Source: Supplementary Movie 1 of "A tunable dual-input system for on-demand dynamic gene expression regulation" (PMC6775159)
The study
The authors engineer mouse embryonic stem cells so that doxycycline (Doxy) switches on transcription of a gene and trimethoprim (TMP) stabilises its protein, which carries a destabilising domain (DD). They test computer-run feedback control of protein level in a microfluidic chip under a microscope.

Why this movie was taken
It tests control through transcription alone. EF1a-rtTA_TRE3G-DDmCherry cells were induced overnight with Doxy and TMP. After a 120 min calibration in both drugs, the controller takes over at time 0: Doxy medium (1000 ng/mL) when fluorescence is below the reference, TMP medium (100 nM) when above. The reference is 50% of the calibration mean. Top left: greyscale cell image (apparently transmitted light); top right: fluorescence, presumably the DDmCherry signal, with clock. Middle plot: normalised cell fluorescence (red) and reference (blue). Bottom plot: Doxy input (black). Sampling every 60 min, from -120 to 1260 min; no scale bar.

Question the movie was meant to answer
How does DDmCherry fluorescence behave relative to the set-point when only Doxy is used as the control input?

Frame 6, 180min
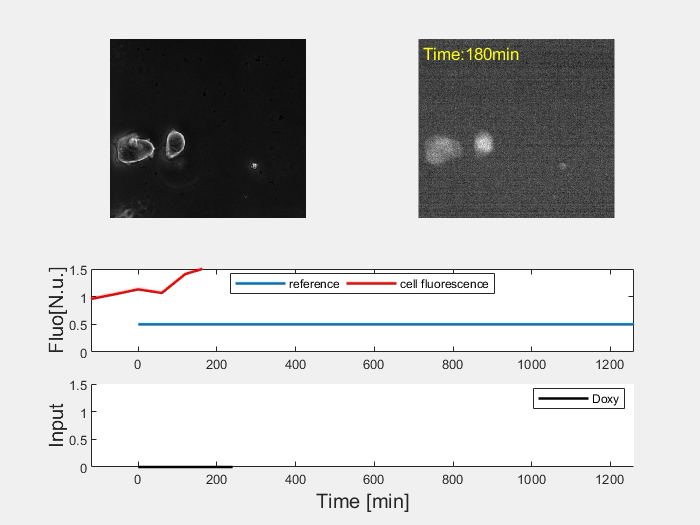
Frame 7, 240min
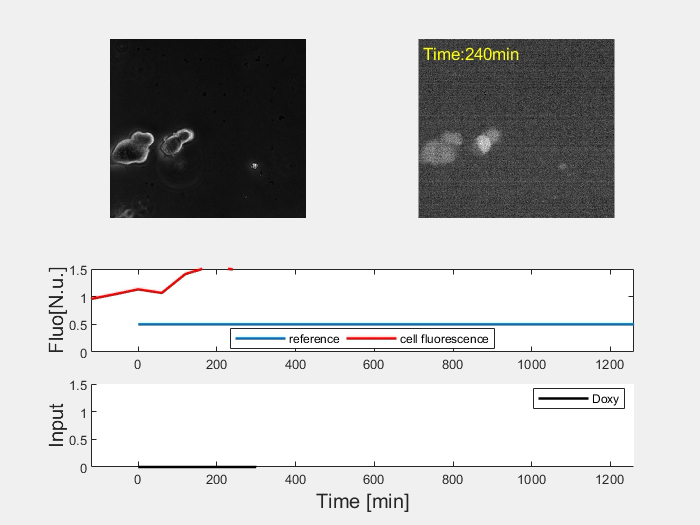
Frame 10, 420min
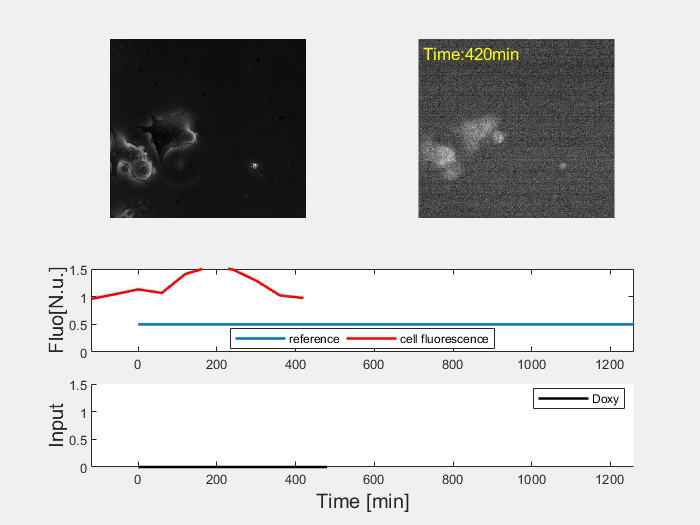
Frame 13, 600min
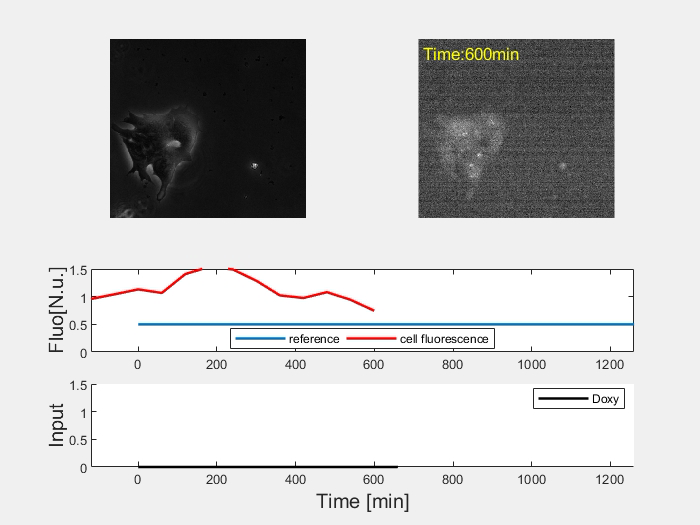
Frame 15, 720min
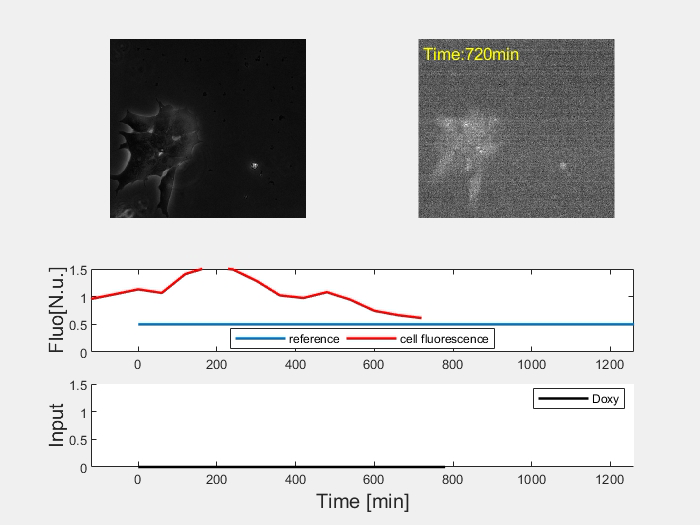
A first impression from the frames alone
DDmCherry reading follows cell rounding and spreading, with Doxy off throughout. Seen: the reading jumps from about 1.08 to 1.4 and beyond 1.5 as the spread cluster becomes compact bodies (60-180 min). It falls while the cells re-spread, then rises from about 0.71 to 0.95 in the hour when the colony contracts (900-960 min). Doxy is plotted at zero throughout. The earlier notes found the summed displayed signal nearly level across these shape changes. Inference: thickness changes move the mean intensity by an amount comparable to the 50% step the controller was asked to make, so the controller partly senses morphology. Changes in which cells lie in view also contribute.

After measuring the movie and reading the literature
Fluorescence reading follows cell rounding and spreading
In this one recording of one group of cells, the brightness number given to the controller rose by about 44% as the cells rounded up and fell as they spread, in 9 of the 10 largest hourly changes moving opposite to the area the cells covered, while total red light from start to peak of the rounding changed by only a few per cent.

Mouse stem cells that had made DDmCherry were kept in stabilising TMP with Doxy off for 21 h, because their reading never reached the set-point. No z-stack, constitutive colour or raw counts exist here, so thickness as the cause stays untested, and everything below is one colony in one movie.

The published reading climbs to 1.54, sinks to 0.60 and returns to about 1.0 (Fig. 3a). The cells change shape alongside: compact, phase-bright bodies at 120-240 min, a broad sheet by 600-840 min, contraction after 900 min. The supplement defines the reading as mean background-subtracted red intensity inside a mask built from phase-contrast edges.

I rebuilt that quantity. The displayed fluorescence appears rescaled frame by frame, so sums taken directly from it mislead. Corrected by background noise, the rebuilt mean follows the published trace at r=0.94-0.97; corrected by a debris particle, 0.81; uncorrected, 0.66 and not significant. After time 0 the trace and covered area move oppositely in 17 of 21 steps and in 9 of the 10 largest; integrated signal agrees in sign only at chance level. From 60 to 180 min the trace gains 44%, 1/area 33%, integrated signal 2-3%. One body that never touches the edge covers 22% less area, is 25% brighter on average and keeps its total within 3% as it rounds from 120 to 180 min; re-spreading by 58% dims it to 0.69.

Several results go against a simple shape story. With debris gain, integrated signal is 31% up at 120 min, the isolated body's total falls to 0.76 on rounding, and the late total drops to 0.65. The 900-960 min rise is only partly reproduced (x1.01-1.26 against x1.34). The 420-480 min rise follows integrated signal. No other movie gives a clear repeat (0 of 5 opened, 4 measured). In Movies 3 and 4 the same method finds true loss, to about 0.45, so there the reading reports protein.

The long decline also contains more than shape. Two compact states, 180 and 1140 min, still differ by 35%, as expected if stable protein is shared among more cell mass (inference).

Shape never changed a decision, since the input stayed at zero. The paper's verdict that Doxy-only control fails stands; what weakens is reading this curve as switch-off kinetics. I found no mention of shape in the passages read. Mean intensity rising as area falls is known (PMC3180452), as is ratio imaging to cancel thickness (PMC8418531). This is a new instance of a known confound.

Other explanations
1. Real synthesis after Doxy removal (residual mRNA or Doxy, maturation). For: noise-gain total creeps to about 1.4 by 480 min; debris gain shows x1.31 at 120 min; 420->480 rise. Against: +2-3% at 180 min, when the trace is +44%; total rises while the trace falls. 10% as main cause of the first peak.
2. Real loss over 180->780. For: per-cell amount unmeasured; roughly shape-matched drop of 35-39%; stable untagged mCherry in flow cytometry is about 45% down at 8 h. Against: total in view does not fall over that interval (x1.26 or x1.07). Per-cell dilution is a likely co-contributor.
3. Cells crossing the left edge. For: the left body's mask touches the edge throughout 0-420 min, more after 180. Against: the right body, never at the edge, shows the same pattern from 120 to 300. About 10% for any fast step.
4. Mask error. For: the 900->960 step depends on threshold, and at threshold 20 spread cells are missed and the 1/area relation weakens (0.62). Against for 60->180: integrated x1.01-1.02 at all five thresholds. About 25% as a major part of 900->960.
5. Focus, lamp, display gain. Phase debris signal steady at 3093-3602, so no gross defocus; display rescaling cannot affect the authors' trace. Lamp drift not excluded because the panels are rescaled. About 5%.
6. Bleaching cannot make rises; it may add to late decline.

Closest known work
Nearest opened: PMC3180452 (passages): in widefield 20x H2B-GFP movies average intensity rises while area falls at mitotic entry, and the pair is used to detect mitosis. Same trade-off; differs in being nuclear, due to chromatin condensation, and outside any controller.
PMC8418531 (opened, passages): intensity scales with local thickness, and ratio imaging reduces volume artefacts. Same principle and remedy; biosensors, no control loop.
PMC6775159 (source, opened): same trace, no shape analysis found.
PMC9605644 and PMC11368818: search hits, not opened. Fracassi et al. 2016 and Postiglione et al. 2018 (the authors' earlier platform papers) did not appear in my searches and are unread; either might mention it.
Left as new: only the quantified instance, that this published control trace is largely reproduced by area changes.

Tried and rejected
WITHDRAWN from my first draft: (a) 'integrated signal never fell below calibration after time 0': true with noise gain (minimum 1.07) but not with debris gain (minimum 0.65 at 1200 min) or at threshold 20 (0.46, cells missed). (b) 'within 7% under both gains' through the rise: debris gain gives x1.31 at 120 min. (c) The a check 'same bodies' figures: that mask merged both bodies and touched the edge; replaced by the isolated right body. (d) Movie 3 as a suggestive repeat.

Also against or null: a fluorescence-based mask gave a flat uncorrected mean (52->54) over 60-180 min while the trace rose 44% (display rescaled); with debris gain and that mask, integrated correlates weakly with the trace (r=0.41, p=0.048), though not in the phase mask (r=0.13). Uncorrected mean is not significant by circular shift. The two gain references disagree after about 840 min. Right body could not be split at 60 min. Eight literature searches found no report in a gene-expression controller.

